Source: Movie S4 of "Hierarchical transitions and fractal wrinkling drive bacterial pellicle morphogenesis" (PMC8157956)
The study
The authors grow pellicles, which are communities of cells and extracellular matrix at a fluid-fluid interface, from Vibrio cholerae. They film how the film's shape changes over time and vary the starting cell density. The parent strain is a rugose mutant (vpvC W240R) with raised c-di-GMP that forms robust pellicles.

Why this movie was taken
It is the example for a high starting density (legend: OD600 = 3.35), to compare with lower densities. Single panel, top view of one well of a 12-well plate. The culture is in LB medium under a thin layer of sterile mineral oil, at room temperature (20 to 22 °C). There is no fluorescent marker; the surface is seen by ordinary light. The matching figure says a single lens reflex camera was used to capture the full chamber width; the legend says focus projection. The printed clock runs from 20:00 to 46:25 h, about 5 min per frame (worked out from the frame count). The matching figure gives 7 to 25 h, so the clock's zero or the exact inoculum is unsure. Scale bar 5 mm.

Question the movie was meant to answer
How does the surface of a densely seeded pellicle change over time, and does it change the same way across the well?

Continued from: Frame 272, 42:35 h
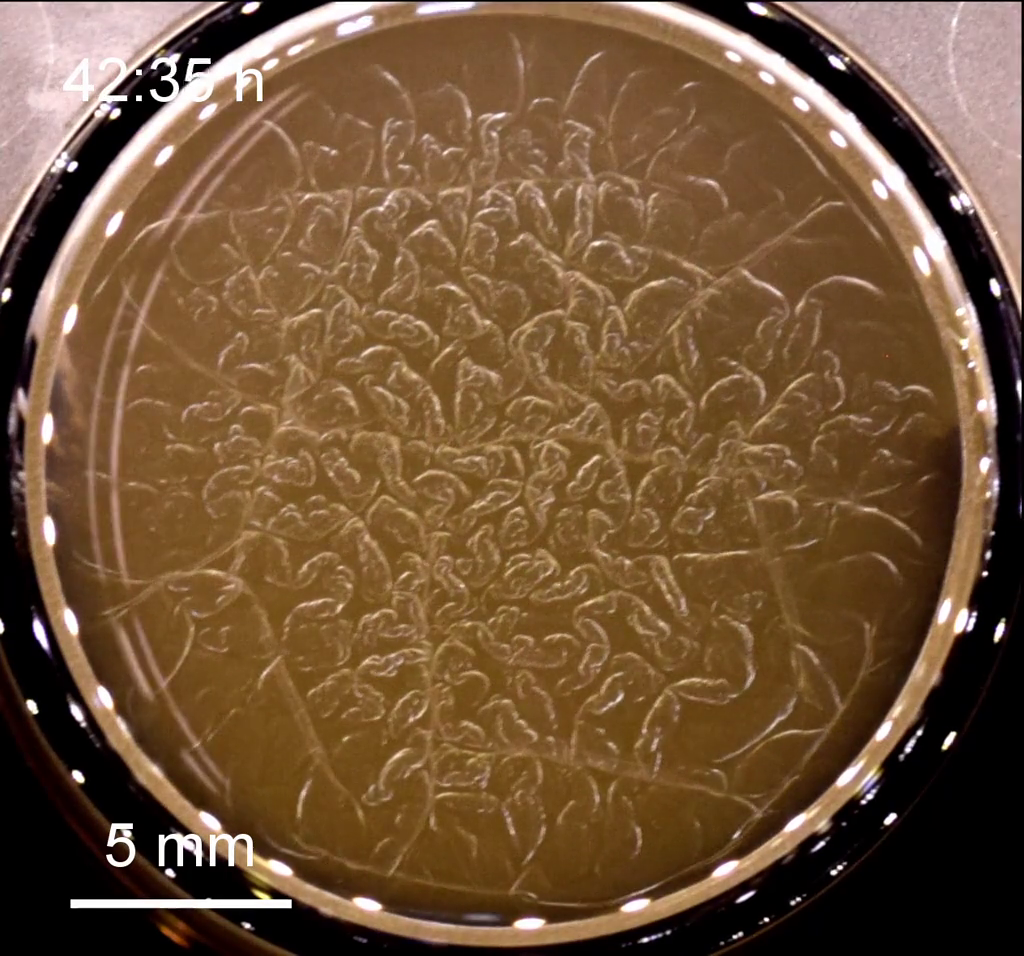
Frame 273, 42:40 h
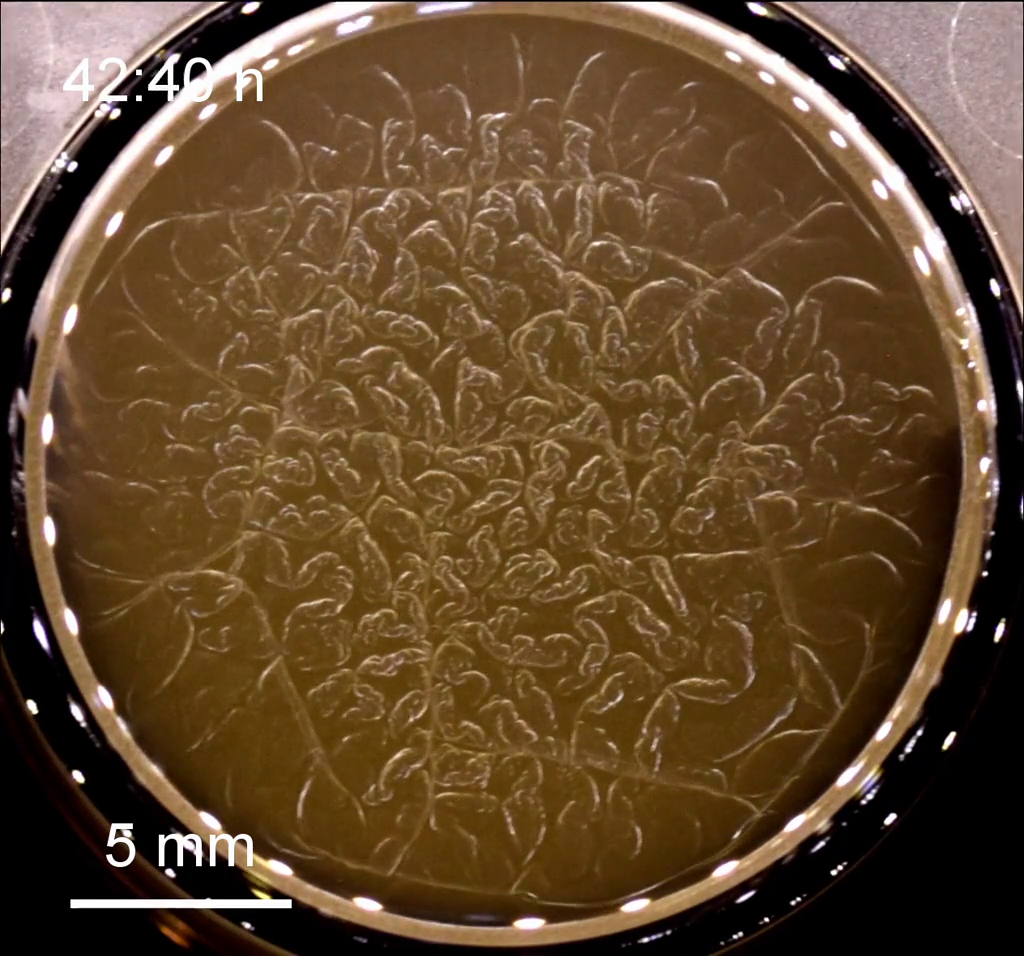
The pellicle does not visibly remodel in these five minutes: the crowded loops in the centre, the older long folds and the sparser branches toward the wall all keep their shapes and junctions. Cells are probably still adding a little biomass and matrix, but too little to register as new relief, and no abrupt release of stored compression can be seen. The sheet is most likely loading slowly while its folds hold the area already gained.

The paired arcs disappear as the well dims, and the folds they crossed continue unbroken and undisplaced, which again places them outside the film as lamp reflections. A faint curved crease near the wall on that side is now easier to see, but it was probably only masked by the glare. The outer zone there therefore carries shallow creases closer to the wall than the previous frame suggested, consistent with edge folding that lags the centre rather than being absent.

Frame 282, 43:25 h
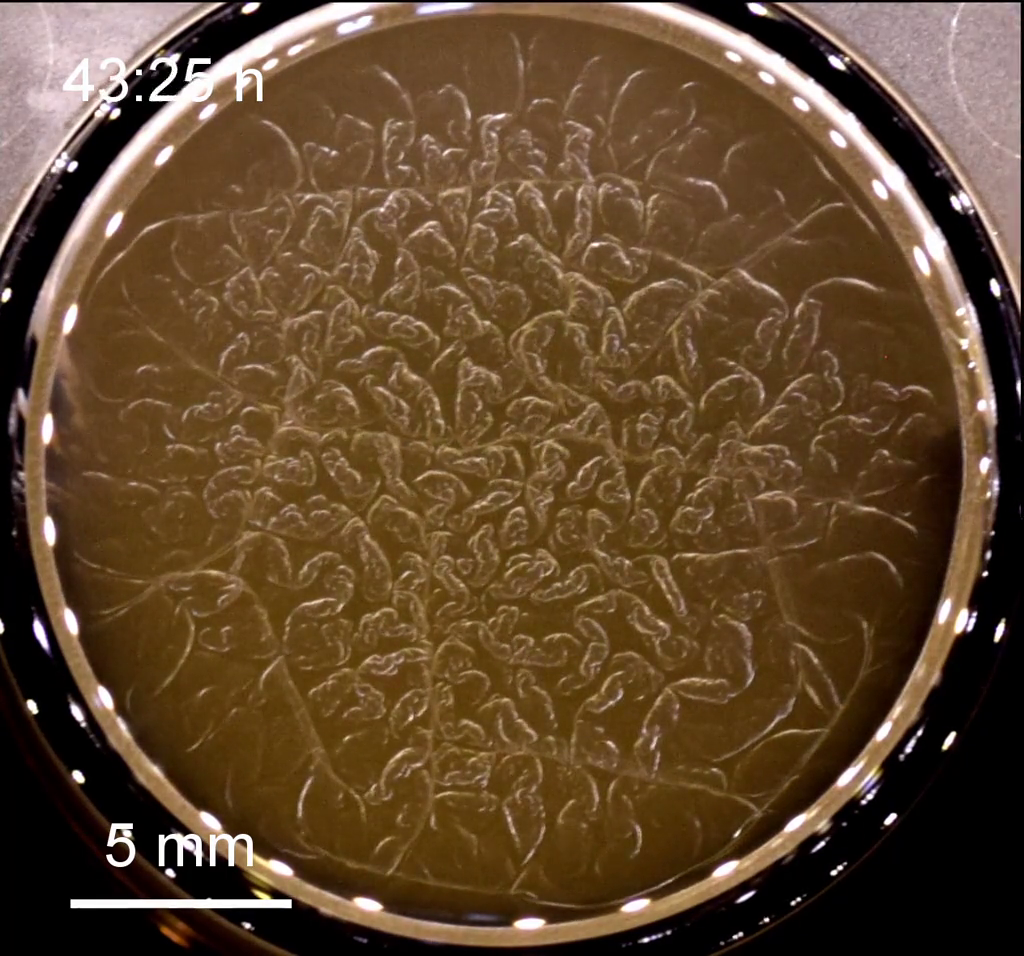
The pellicle keeps folding gradually and without jumps: over 45 minutes its long folds, their junctions and nearly all the crowded central loops keep their positions, and no abrupt release of compression is visible. Relief nevertheless spreads. Under similar light, the share of the surface showing fold edges rises by about one percentage point, in the centre to 31 per cent and in the outermost zone to 20 per cent. The pattern itself changes about a third more slowly than between 40 and 41:30 h. Cells and matrix are thus probably still adding area that goes into folds already there. Fewer free sites in a crowded sheet, or scarcer nutrients or oxygen, could each explain the slower remodelling.

The clearest single changes are toward the wall. Within the fold fan there, a short fold gradually gains a clearer second edge and approaches a narrow V. A curl inside a flank compartment also seems to open into a fuller loop. These changes are only a few tenths of a millimetre, but they fit the outer zone still taking up excess area after the centre has become densely folded. Where a smooth arc near the wall fades, the cause is uncertain, because the light on that side also changes.

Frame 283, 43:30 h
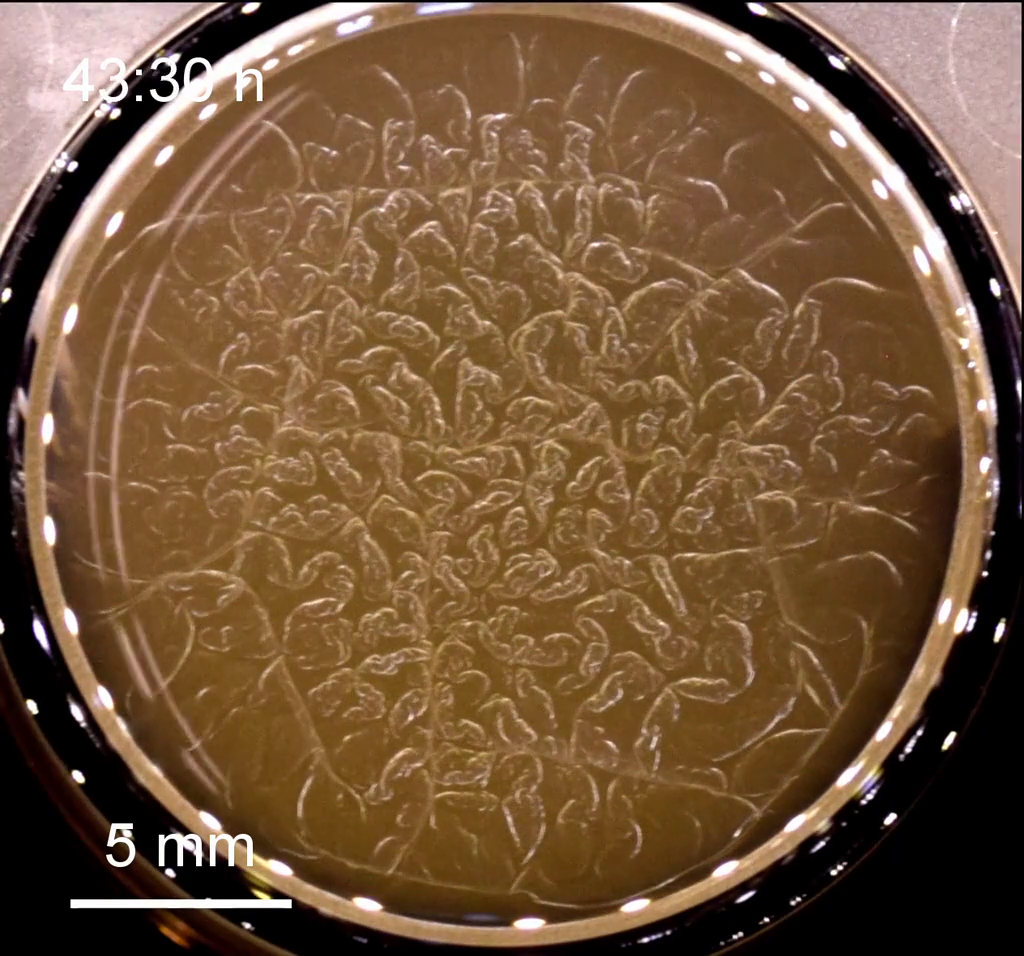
The pellicle does not visibly remodel in these five minutes. Its crowded central loops, older long folds and sparser outer branches all keep their shapes and junctions, including the fold fan near the wall and the small curl in the compartment beside it. The sheet releases no stored compression abruptly, and at the gradual pace of the preceding 45 minutes any biomass or matrix the cells add in one interval is too little to show as new relief. Stillness over so short a time cannot tell whether growth has slowed or the sheet is still loading or thickening.

The paired arcs inside the wall return as the well brightens, and the folds they cross stay unbroken and in place, so they are again lamp reflections, probably from the oil surface, rather than new edge folds. The outer zone therefore remains less densely folded than the centre, with no sign in this interval that it is catching up.

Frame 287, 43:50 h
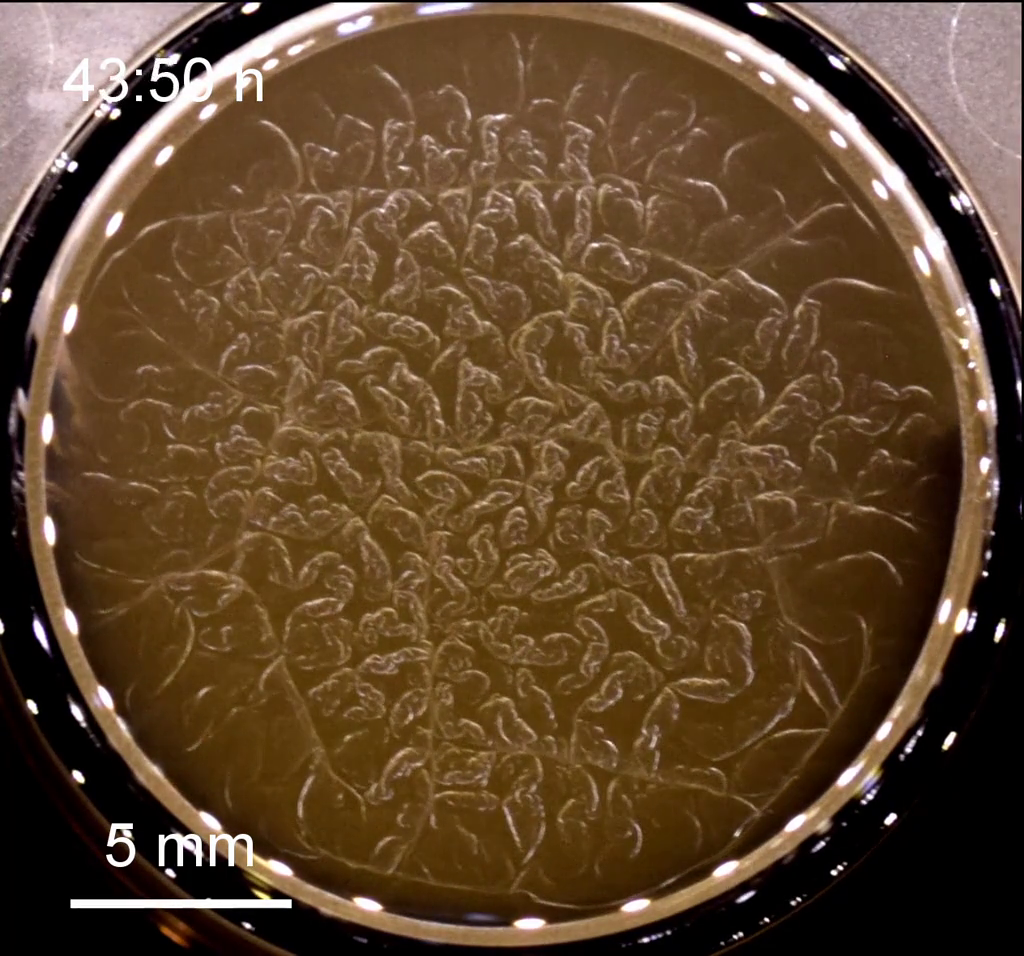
The pellicle shows no abrupt release of compression over these 20 minutes. The crowded central loops, the older long folds, the fold fan near the wall and the small curl in its neighbouring compartment all keep their shapes and junctions. Beneath this stillness the slow folding continues: compared with 43:25 h, under similar light, fold edges cover slightly more of the outermost zone, about 21 rather than 20 per cent, and the centre gains a little too. Cells are therefore probably still adding biomass and matrix that deepens or extends existing folds, though some may also go into thickening the sheet.

The paired arcs disappear in a single five-minute step as the well dims, leaving the folds they crossed unbroken, so they were again lamp reflections and not edge folds flattening out. Some shallow creases toward the wall look clearer or fainter in the new light, which is weak evidence for real movement on their own. The outer zone remains more sparsely folded than the centre. The rapid remodelling seen earlier has given way to gradual growth of folds in place.

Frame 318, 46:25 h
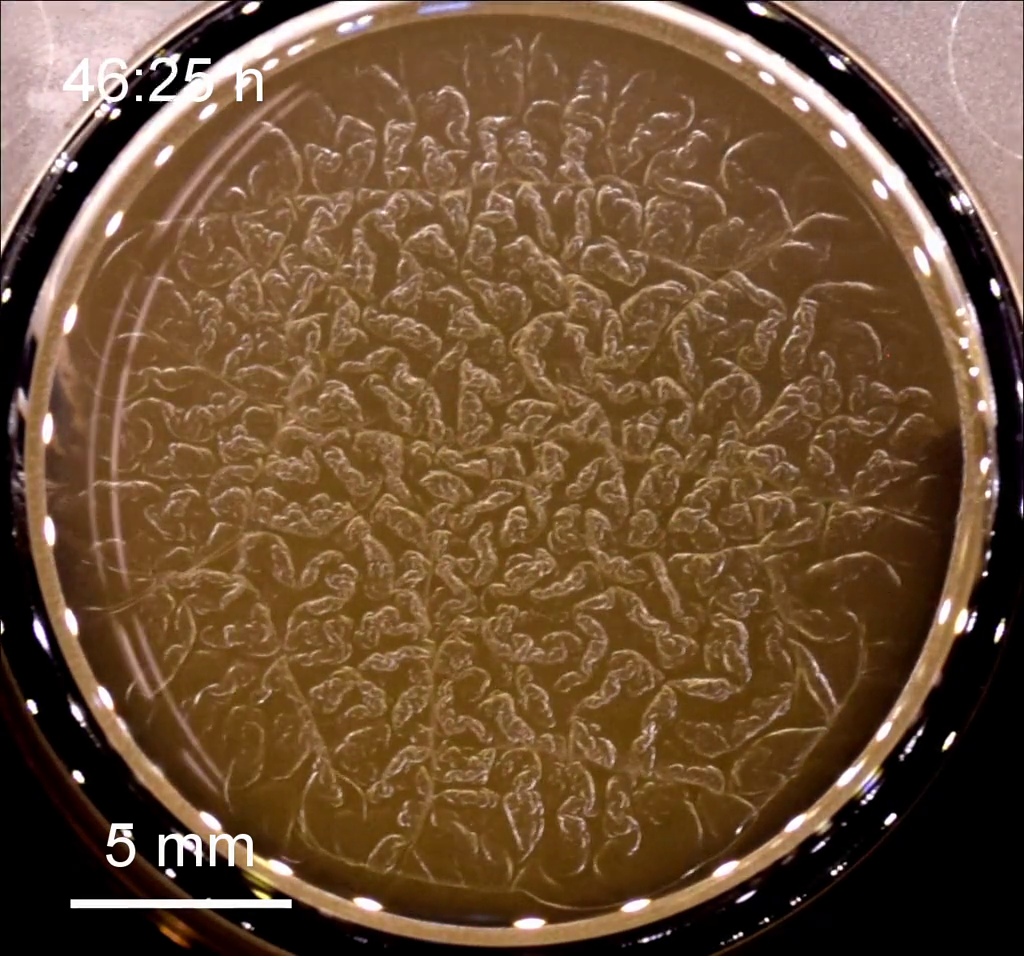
The pellicle continues its gradual folding, now most clearly in its outer zone. Cells and matrix are probably still adding area there, while the densely folded centre largely keeps its pattern, with only modest thickening and crumpling of loops. By 45:40 h fold edges cover about 24 per cent of the outermost zone, up from 21, against 34 per cent in the centre. The pace is close to that since 42:40 h, so the film never really paused. Beside the fold fan, the small curl grows into a crumpled loop by about 45:10 h. In the once smooth area nearer the wall, faint creases gradually sharpen, by about 44:35 h, into arcs and a narrow loop 1 to 2 mm long. Similar curls appear near the wall on the other flanks. The outer tip of an old diagonal fold draws back and bends between 44:10 and 44:20 h, so the framework is still being remodelled. The returning paired arcs are again reflections.

Across the movie, the film passes from smooth to parallel wrinkles that travel toward the wall, then to long folds that come to rest, and finally to crowded loops, but unevenly: the outer zone lags and remains sparser. Compression probably differs in size and direction near the wall, though thickness or growth could differ too.

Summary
Vibrio cholerae cells at the LB–oil interface divide and, with raised c-di-GMP, probably secrete matrix that binds them into an elastic sheet. The fixed wall limits spreading, so growth probably builds compression that the sheet relieves out of plane. Its surface stays smooth from 20:00 to about 24:00 h, then buckles into long parallel wrinkles about 0.8 mm apart, clear by 24:40 h. These wrinkles travel: crests move about 0.4 mm, later 0.25 mm, every five minutes, toward the wall once they can be followed, until the long folds come to rest at about 29:00 h. By 27:00 h compression gathers into fewer, steeper folds, some rearranging within five minutes, too fast for growth alone and consistent with release of stored elastic stress. By 30:30 h cross-folds meet older ones at T-junctions, giving a network that encloses compartments by 32:50 h. Short curved folds enter these compartments from about 31:05 h and curl into crowded loops by 39:35 h. The centre then changes little in outline while folding continues gradually, most clearly toward the wall, up to 46:25 h. Growth, stress, thickness and liquid flow were not measured, so this mechanism is inferred.

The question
The movie partly answers it. The description is clear: the film passes from smooth (20:00 h) through travelling parallel wrinkles (25:30 h) and a fixed fold network (32:50 h) to crowded loops (42:35 h). The well does not change uniformly. At 25:30 h one half is wrinkled while the opposite half is almost smooth; at 42:35 h the centre is densely looped while the outer zone has sparse arcs and branches, and near the end fold edges cover about 34 per cent of the centre but 24 per cent of the outermost zone, which is still catching up. The movie does not show why, because stress, thickness and growth cannot be separated from above. Uneven lighting may hide shallow relief, and one well cannot establish a density effect.

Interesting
First, the young film's wrinkles move outward for hours. In the paper's low-density movie (OD600 = 0.01), a smaller field, wrinkles stay where they form. I am sure the crests move, unsure whether liquid currents carry the film, it expands unevenly, or a wave runs through it. Beads on the film and in the liquid, filmed every few seconds, would tell.

Second, folds can switch or be undone. Near the wall a ridge gives way to one further in within five minutes (26:35, 27:05 and 27:25 h), a new fold snaps into place at 32:55 h, and a diagonal fold over 4 mm long fades by 38:30 h. I am fairly sure of these events; elastic snapping is my reading. Film rheology under fixed light, with and without RbmA, which the first wrinkles and ridges do not need (PMC9561665), would show whether matrix linkage sets how quickly stress is released.

Third, from 42:35 to 46:25 h new folds appear mainly near the wall, while the central pattern persists. The centre may be nutrient-limited, thickening unseen, or locked by crowding, while the edge yields later. The contrast is modest, since relief still grows slowly in the centre, and the cause is uncertain. Growth reporters, thickness maps from wall to centre, and freeing the edge from the wall could separate these.

